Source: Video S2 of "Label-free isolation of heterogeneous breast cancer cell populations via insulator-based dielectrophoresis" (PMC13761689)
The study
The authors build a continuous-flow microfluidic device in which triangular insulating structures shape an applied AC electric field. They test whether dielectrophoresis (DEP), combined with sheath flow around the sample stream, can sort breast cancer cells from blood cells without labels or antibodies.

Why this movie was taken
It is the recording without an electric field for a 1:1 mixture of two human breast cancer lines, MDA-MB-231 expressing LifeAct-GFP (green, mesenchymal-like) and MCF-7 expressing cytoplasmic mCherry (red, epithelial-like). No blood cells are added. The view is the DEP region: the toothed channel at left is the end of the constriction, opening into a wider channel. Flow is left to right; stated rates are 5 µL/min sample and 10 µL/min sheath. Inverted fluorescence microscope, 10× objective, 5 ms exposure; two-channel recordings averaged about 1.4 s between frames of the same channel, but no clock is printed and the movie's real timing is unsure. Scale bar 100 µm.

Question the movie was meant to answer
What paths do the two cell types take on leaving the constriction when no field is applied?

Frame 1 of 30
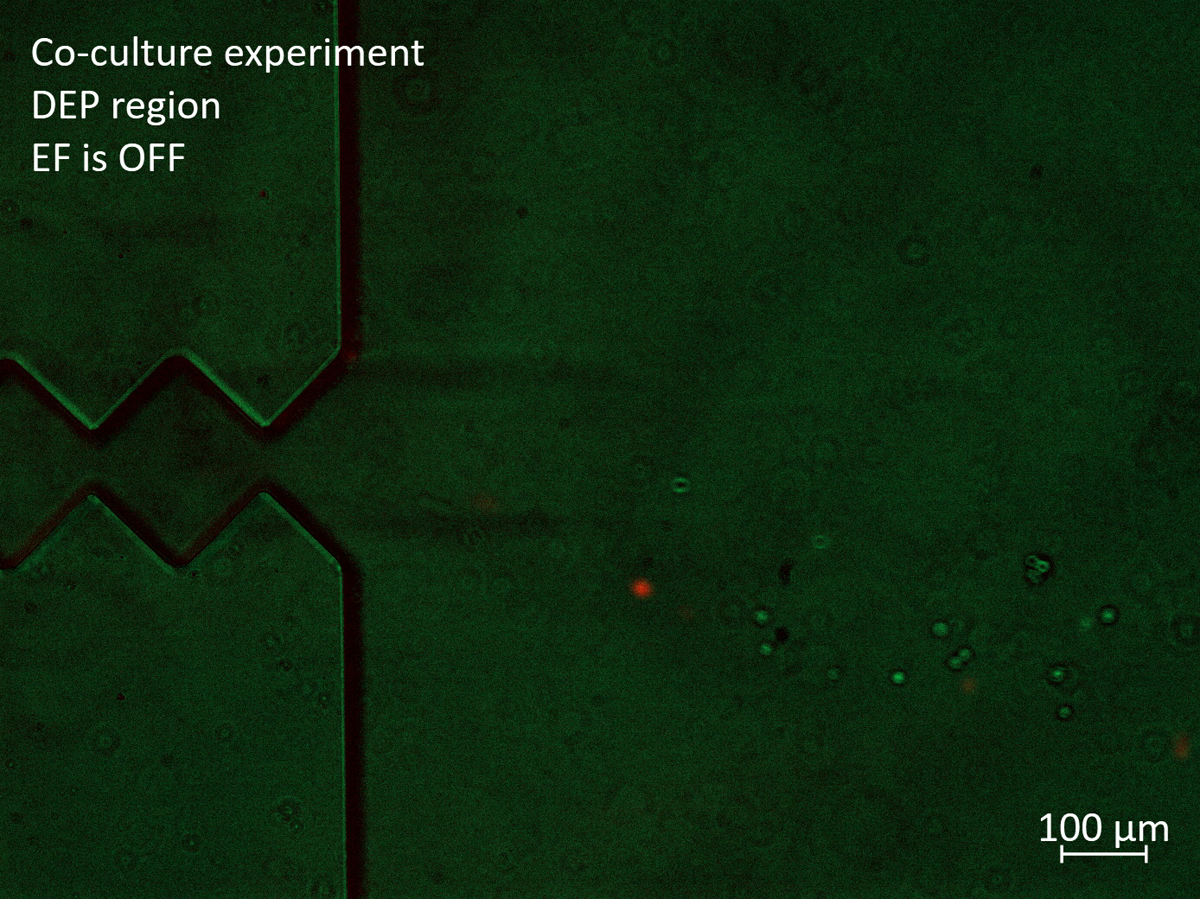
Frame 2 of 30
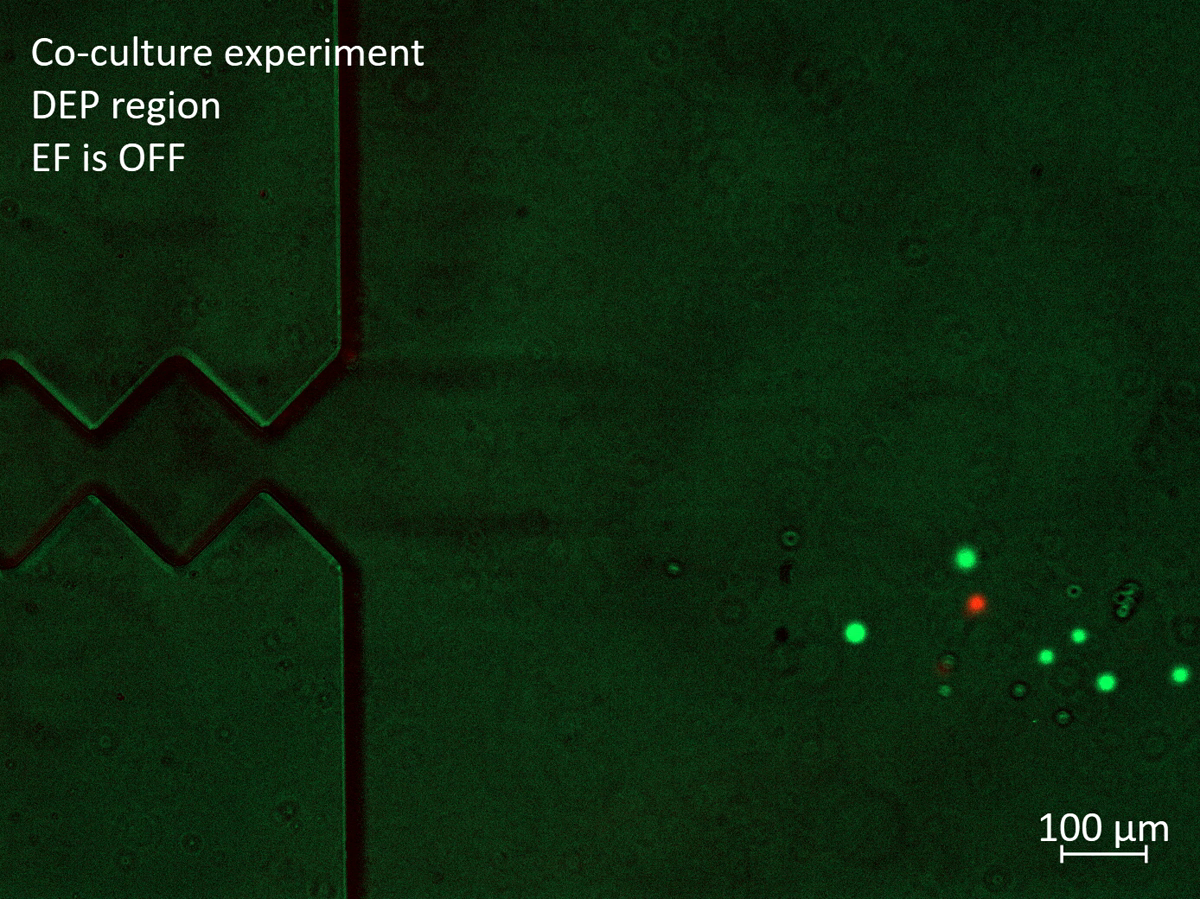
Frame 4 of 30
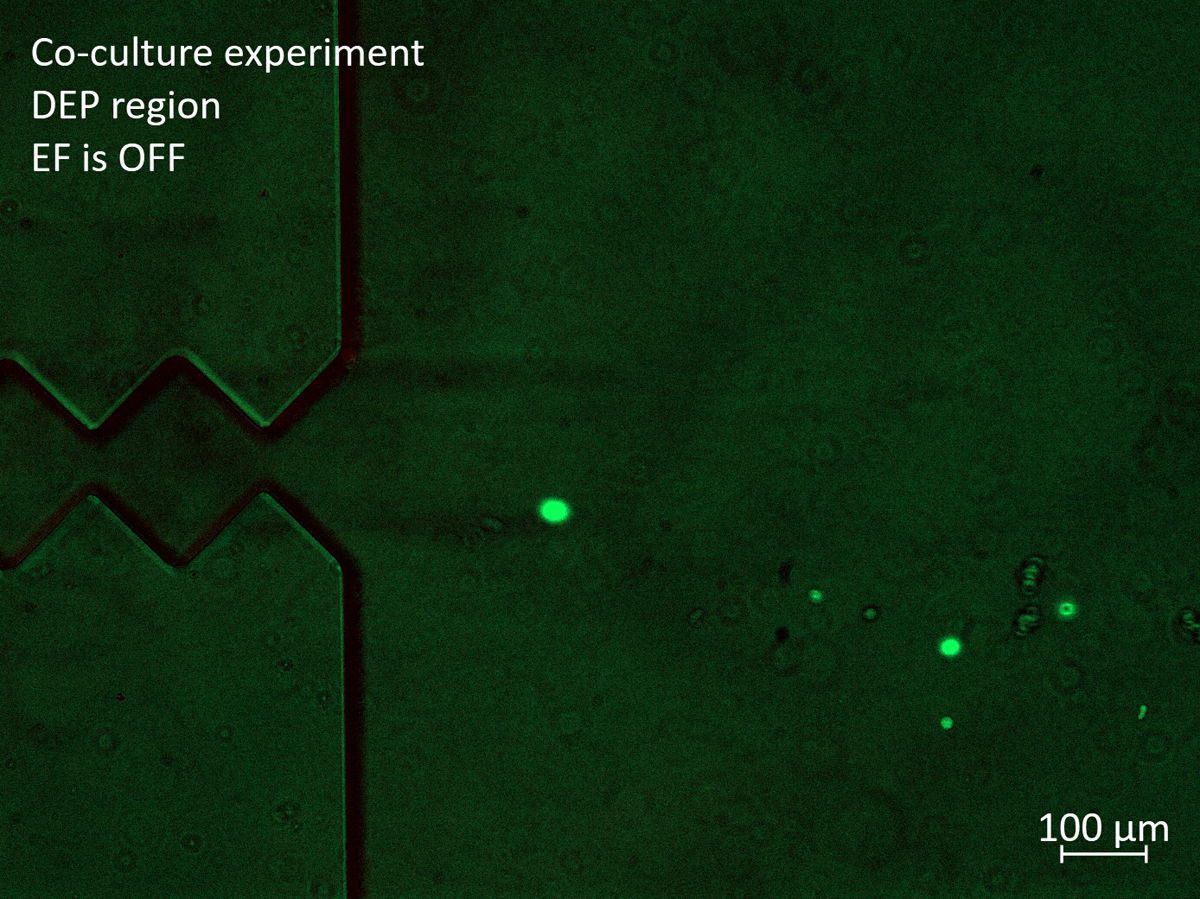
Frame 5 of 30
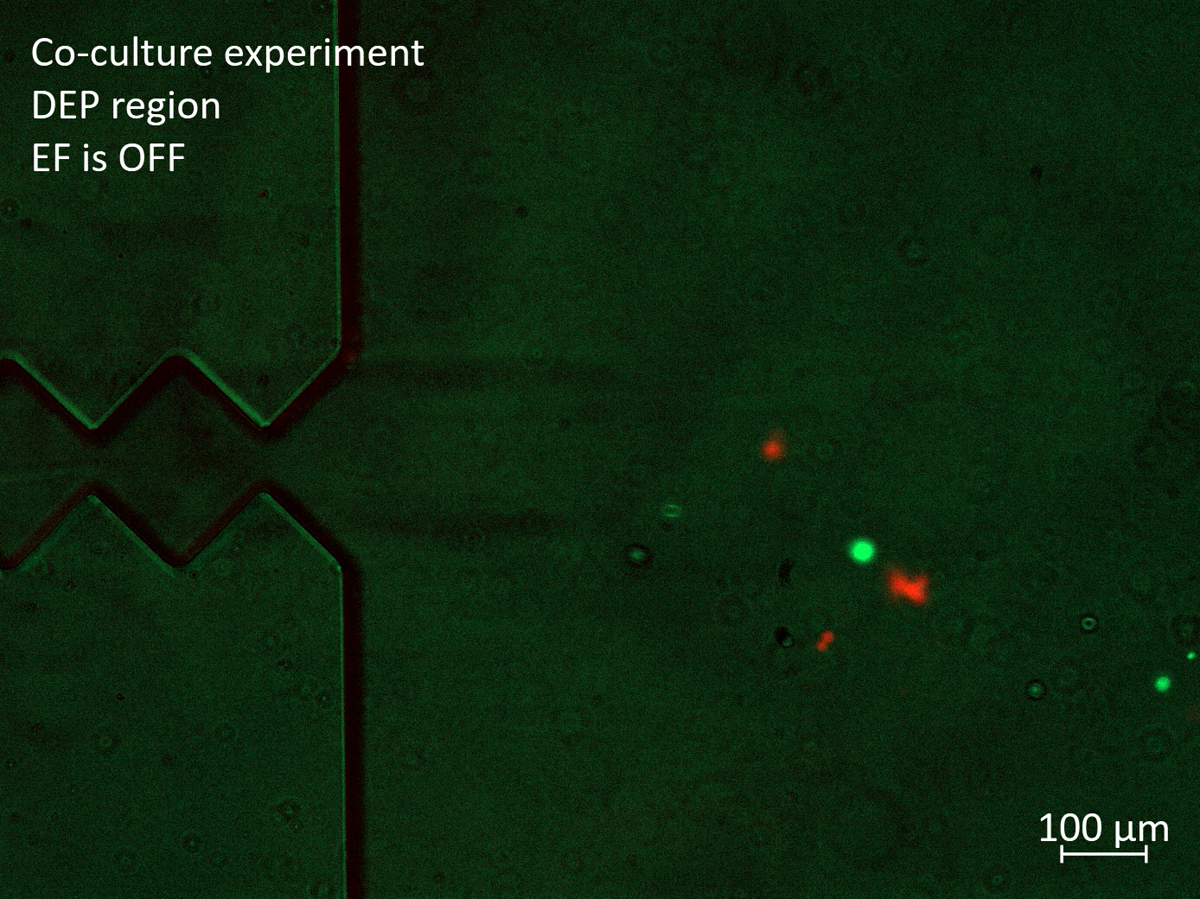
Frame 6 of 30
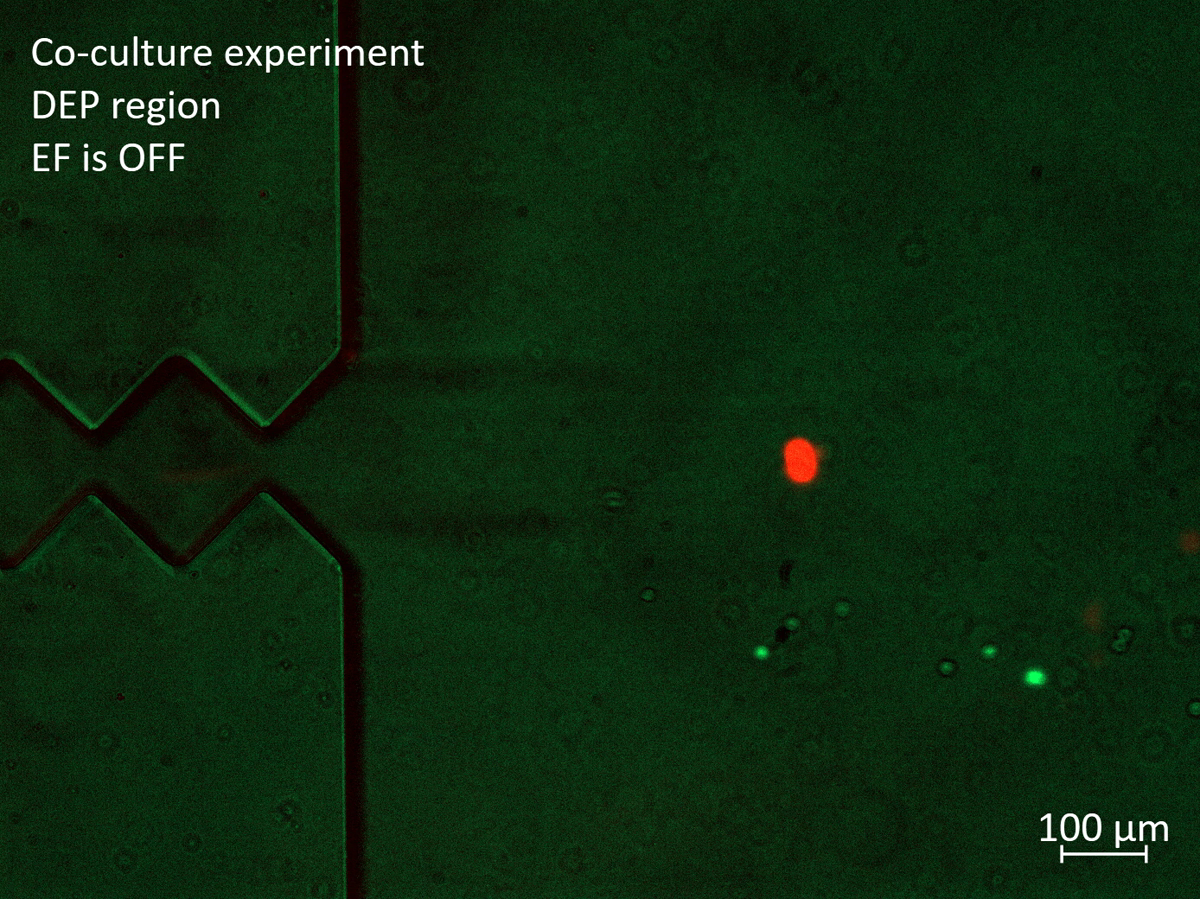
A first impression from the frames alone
Smaller bodies travel farther from the axis in both lines with no field applied. Seen: at similar distances from the exit, small MDA-MB-231 and MCF-7 bodies tend to lie farther out, and large or joined bodies nearer the axis (rank correlation about -0.6 in each line, from the notes). Exceptions include the large MCF-7 body far out at frame 24 and the cluster across the axis at frame 22. Known: when a stream held near one wall leaves a narrow segment, larger particles have centres farther from that wall, and widening streamlines amplify the difference (pinched-flow fractionation). Inference: the device may already sort by size hydrodynamically. A field-on shift would then mix hydrodynamic and dielectrophoretic size effects, and MCF-7 would look more 'inner' simply because it more often travels as joined cells.

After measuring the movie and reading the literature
Field off, bigger cells leave nearer the axis
In one recording with no electric field, larger cancer cells tended to leave the narrow channel nearer its midline than smaller ones, clearly in one cell line and more weakly in the other; a second recording shows it poorly, and the cause was not tested.

Not tested, and needed for any cause: bead controls, depth imaging, tracking through the teeth. An independent repeat failed to be clean.

The question is whether cells leave this dielectrophoresis device already ordered by size with the field off. In Video S2 they do. Among MCF-7 detections, 31 of 33 in the smallest third lie in the outer half of the fan and 30 of 33 in the largest third lie in the inner half. For MDA-MB-231 the counts are 16 of 24 and 18 of 23. Rank correlations are -0.69 (n=99) and -0.57 (n=70), matching the first reader's value.

Blur enlarges cells, so focus matters. In MCF-7 the order holds in the sharper half (13/17, 15/16) and under 20 µm (18/22, 19/22). In MDA-MB-231 those counts are not significant (7/12, 9/12; 10/19, 13/19), although rank correlations remain, at -0.36 in each case. Total light in unsaturated cells agrees (-0.71 and -0.30). The order is therefore firm in MCF-7 and moderate in MDA-MB-231. Three of the seven largest MCF-7 bodies lie far out, and one lies across the axis.

It does not repeat cleanly. In S6, MCF-7 shows a weak trend (29/50, 35/49) that vanishes under 20 µm, while MDA-MB-231 shows none (36/67, 36/67) and reverses when sharp. S4, at the outlet, shows no clear trend.

The first reader proposed wall exclusion, as in pinched flow. The two streaks crossing the last tooth are 10-11 µm off axis, which leaves about 14-26 µm to the wall, against a mean cell radius of 7 µm. Published designs press cells to the wall, and one advises a segment 1.3-1.5 times the largest cell. So exclusion is doubtful for ordinary single cells, though possible for clusters; two streaks cannot settle it.

My best guess is ordering before the last tooth, magnified by the widening chamber, but where it arises is unknown. A depth explanation has evidence against it in S2: sharpness adds nothing once size is held constant (-0.03, -0.04), and ring size is unrelated to centre contrast.

The paper reports no size-position measurement. Figs S2 and S3 model streamlines only; Fig. S4 sizes nothing; the Fig. 3 image was unavailable. What is left as new beside PMC6527678 is one field-off recording of a known kind of effect. Field-off cells are still described as going to waste, so its practical weight is small.

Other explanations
1. Pinched-flow wall exclusion (about 25%, mostly for clusters of 30-45 µm in a gap stated as 50 µm). For: sign, both lines, stronger where the stream is displaced to one side. Against: the only two streaks spanning the last tip lie 10-11 µm off axis (frames 16, 26), leaving about 14 µm to the wall for a 50 µm gap, or about 26 µm if outer bright edges are the walls; the paper's mean cell radius is 7 µm. A wall can centre a body but not carry it across: 1 of 7 MCF-7 bodies over 30 µm in S2 and 9 of 17 in S6 lie above the axis (many in S6 are defocused and S6 is a wider stream). S6 has the same outer angle (19-20 degrees) without a clean trend. Two streaks cannot exclude contact by other cells.
2. Apparent size from blur (about 10% as whole cause in S2; likely a large part of S6). Against in S2: light, sharp-half MCF-7 and fixed-sharpness tests. For: MDA-MB-231 counts lose significance in the sharp half; S6 trends vanish in focus.
3. Inertial lift (about 5%): estimated too small at the at most about 40 mm/s implied by a 193 µm streak in 5 ms; Fig. S2 simulates up to about 50 mm/s.
4. One-recording effect, such as transient inlet order or clump interactions (about 20%): no independent repeat of S2; detections share frames; the MDA-MB-231 trend halves in the second half of the movie.

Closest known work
Nearest opened: PMC6527678 (passages), a pinched-flow device where beads, erythrocytes and sperm leave at distances from the wall set by effective radius. Same: larger bodies have centres farther from one wall after widening. Differs: cells are deliberately pressed to a wall, with bead calibration.
PMC5002493 (opened, passages): simulation advising a pinched segment 1.3-1.5 times the largest cell and noting that wider ones weaken the effect; here the gap is over three times a 14 µm cell.
PMC6632020 (opened, passages): depth-linked size separation in a lattice built for it.
PMC10609158 (search opening only, a check, not opened): hydrodynamic-DEP pre-focusing.
Left as new: only a field-off size order in one recording of this toothed insulator DEP sorter. No paper reporting that was found in 7 searches of the open literature.

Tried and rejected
Noise: rejected in S2 (permutation, frame bootstrap). Blur as whole cause: rejected for S2 MCF-7; less securely for MDA-MB-231, whose sharp-half and under-20 µm counts are not significant. Clumps as sole cause: rejected for MCF-7. Near-identical consecutive frames: none. My earlier reading that a focus-position link recurs in all three field-off movies is withdrawn as evidence for depth ordering: in S2 it disappears at fixed size, and in S6 MCF-7 it is small (+0.16). Sharp bright MCF-7 (n=10) too few to use. Not run: size trend in S1, and S3, S5, S7, S8.

